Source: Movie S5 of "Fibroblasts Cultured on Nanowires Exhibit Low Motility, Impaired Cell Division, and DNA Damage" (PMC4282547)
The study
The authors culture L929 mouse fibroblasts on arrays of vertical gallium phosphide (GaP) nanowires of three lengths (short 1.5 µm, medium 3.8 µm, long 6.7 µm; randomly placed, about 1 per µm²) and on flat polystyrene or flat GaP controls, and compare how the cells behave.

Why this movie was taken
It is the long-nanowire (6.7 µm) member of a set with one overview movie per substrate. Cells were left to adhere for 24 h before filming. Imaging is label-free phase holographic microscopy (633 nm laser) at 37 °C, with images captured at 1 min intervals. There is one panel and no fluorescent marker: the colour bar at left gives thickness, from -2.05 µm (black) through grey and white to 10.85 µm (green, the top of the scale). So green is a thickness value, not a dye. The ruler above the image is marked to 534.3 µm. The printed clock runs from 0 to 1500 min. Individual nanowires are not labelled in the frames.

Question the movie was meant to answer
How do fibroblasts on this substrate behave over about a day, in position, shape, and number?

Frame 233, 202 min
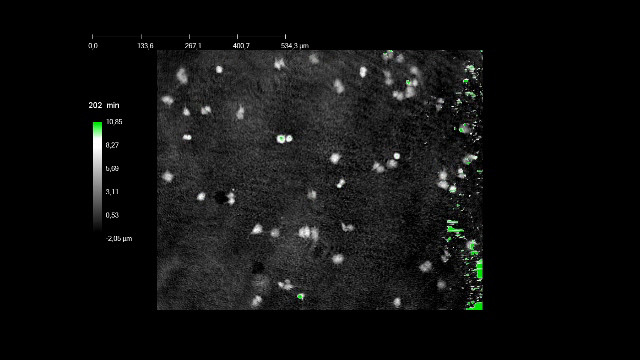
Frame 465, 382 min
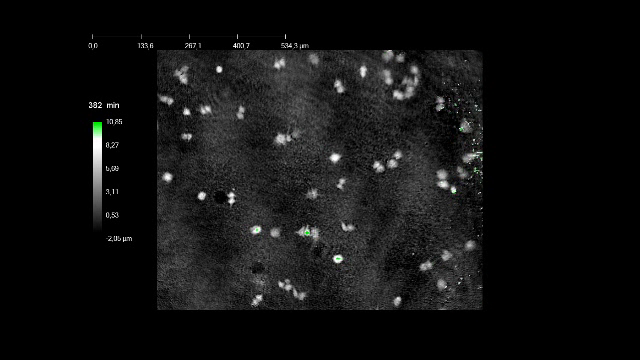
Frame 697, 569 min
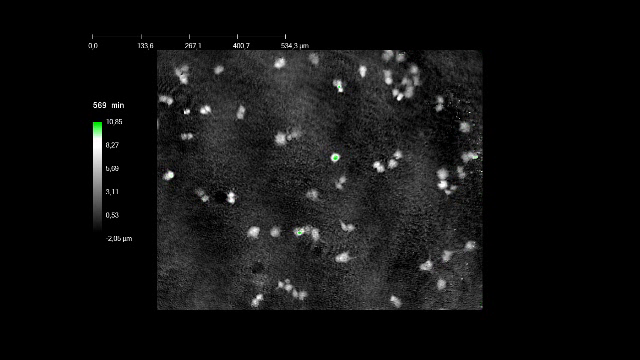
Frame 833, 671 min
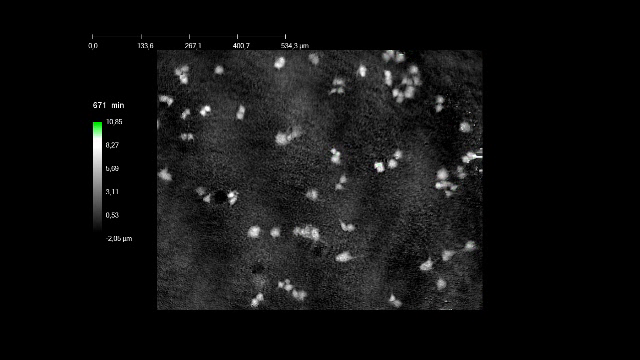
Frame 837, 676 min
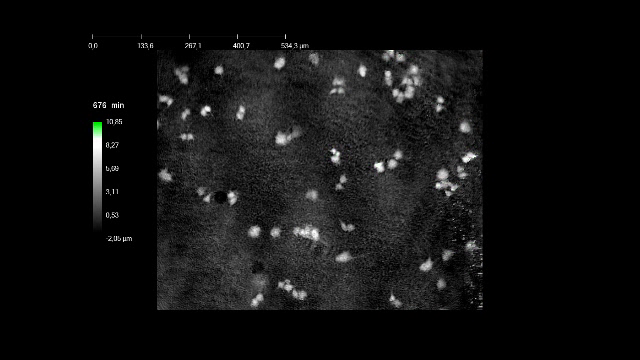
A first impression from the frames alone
A cell that rejoined at about 253 min enlarges for some 20 h and rounds again as a visibly bigger sphere. Frames: the cell was small, round and tall up to about 202 min, lobed at 214-237 min and single by 253. It kept the same position beside the same neighbour, became broader, and at 1479-1500 min is a tall sphere larger than the first. The notes reported both ends without linking them. Inference: it grew through a further cycle after furrow regression and is entering a polyploid mitosis. With the other re-rounding cells (roughly 16-21 h between attempts) this argues against a strict arrest after failed cytokinesis. The final outcome is cut off by the end of the movie.

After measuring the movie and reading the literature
A cell that failed to divide rounds again
On long nanowires, one mouse fibroblast that seems to have tried and failed to split grew by about 60-75% over 20 hours and rounded up again as a larger ball just before the film ended; the growth is no more than that of ordinary cells nearby, and the original paper already shows another cell in the same film rounding again and dividing.

The observation holds for the one cell it concerns. What cannot be tested here is DNA content, and the film ends before any second lobing, so a second mitosis in this cell is inferred.

The cell near (397,155) stays within about two pixels for 1500 min beside the same neighbour. It is a ball about 21 um across until about 205 min, is lobed at about 207-237 min, and is one body by about 250 min. Integrated thickness, a stand-in for dry mass, then climbs from about 1840 to 3180 um3, a factor of 1.7, at every threshold tried, while blank patches stay flat. By 1461-1500 min it is a sphere about 25-26 um across.

That growth does not single out a failed cell. Three ordinary sister pairs, measured whole, grew 1.9- to 2.3-fold over about the same time. Size is also weak evidence for polyploidy: the late sphere (2900 um3) is 1.1-1.5 times the five spheres that appear to split in two (1901-2576), and smaller than three other cells at their first observed attempt.

Was the first event a division attempt? Probably. Its 1830 um3 lies just below those five spheres, and the lobing resembles other failures. But it was round for at least 205 min, against 90 min on polystyrene, and the furrow is barely resolved. Is the last sphere mitotic? Its height matches the target before its first lobing and one ordinary divider, but its fate is unknown.

Other cells give the best support. Of five hand-picked early failures, four rounded again and three (B, C, E) lobed again about 985-1090 min after the first attempt; D did not, and the neighbour is a possible second exception. So failure in this field does not impose arrest on every cell. Nothing is shown for other substrates: single cells could not be linked in the crowded or motile controls, and no measurement here tests whether the nanowires are the cause.

The source paper says this already. Section 2.3, Fig. 4b and Movie S6 follow cell C through an aborted three-way division, growth as one large cell, and division into four 984 min after the first attempt; Fig. S4 shows a cell with nine nuclei. Re-entry after failed cytokinesis is known elsewhere (PMC4891019; PMC3208627), and L929 phase volume as a cycle proxy has been published (PMC4160194). What is left is one less complete example with growth curves, so interest is low.

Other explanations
(a) The first event was not a mitosis but late blebbing or spreading of a round cell, so the last sphere is its first mitosis: about 20%. For: round for at least 205 min against about 90 min for division on polystyrene; smallest of the spheres compared; late size not far above ordinary dividers; growth like ordinary cells. Against: close to (340,183) and (186,137), which split in two after long rounding, and to E; lobing at peak height looks like other failures.

(b) Late sphere is detaching, stressed or dying: about 12%. For: outcome cut off; integrated thickness falls about 8-10% as it rounds. Against: gradual compaction over about 100 min, no blebbing, normal mitotic height.

(c) Two stacked daughters read as one: under 5%. Against: one peak for about 20 h and one sphere at the end.

(d) Fusion or swap with the neighbour: under 3%. Both tracks continue.

(e) Growth is display drift: under 3%. Blank patches flat; D went from about 3790 just after failure to about 4035 um3 at the end.

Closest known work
PMC4282547 (source; most of the text, Figs 2-5, supplement text and page 5 opened) is the nearest: same event in another cell of the same experiment, with division into four. Left as new: one more, less complete cell, and growth curves.

PMC4891019 (passages opened): chrysotile fibres cause cytokinesis regression; multinucleated cells progress through the cycle into multipolar mitosis in live imaging. Same sequence; different fibre and human cells, DNA marker in one line.

PMC3208627 (passages opened): binucleated cells made with cytochalasin B mostly enter mitosis (86-92% in the lines read); also mouse MEF and 3T3 work. Drug-induced.

PMC4160194 (passages opened): holographic phase volume of L929 rises in G2/M arrest and falls in G1 arrest. A cycle proxy; no failed division.

PMC6721694 (not opened; abstract in search): polyploid cells after slippage, cytokinesis failure or fusion go on to multipolar division after heat stress.

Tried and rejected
First sphere being G1-sized, so that the last would be a first mitosis: made less likely by its size, but not excluded. Growth as proof of a further cycle: rejected, since 3 of 3 usable ordinary pairs grew x1.9-2.3; (186,137) may include a nearby cell late on, and the two lobes of (312,194) never move apart, so that split is not certain.

Automated re-rounding search: 5-16 same-site pairs per movie in SD1-SD4 as well, including the polystyrene and flat GaP controls, but links are unreliable in motile or crowded cells. So absence in controls is not shown. Rounded events of at least 24 um: 7 of 92 (main), 3 of 339 (SD1), 1 of 234 (SD3), 35 of 186 (SD4), 32 of 337 (SD2); SD2 and SD4 confounded by scale or crowding.

A check stopped with an error before the last three approach curves, (288,137), (312,194) and (168,175), and E's second approach was mostly not segmented; E's second size rests on a check. Neighbour spikes in a check are segmentation leaks. C after 1340 min is unreliable because it had split. (168,175) lobed at about 540 min, and a second lobing at the same site at about 1340-1390 min may be a second attempt or a daughter dividing, so it was not counted. The survey of failures was by hand, not exhaustive.

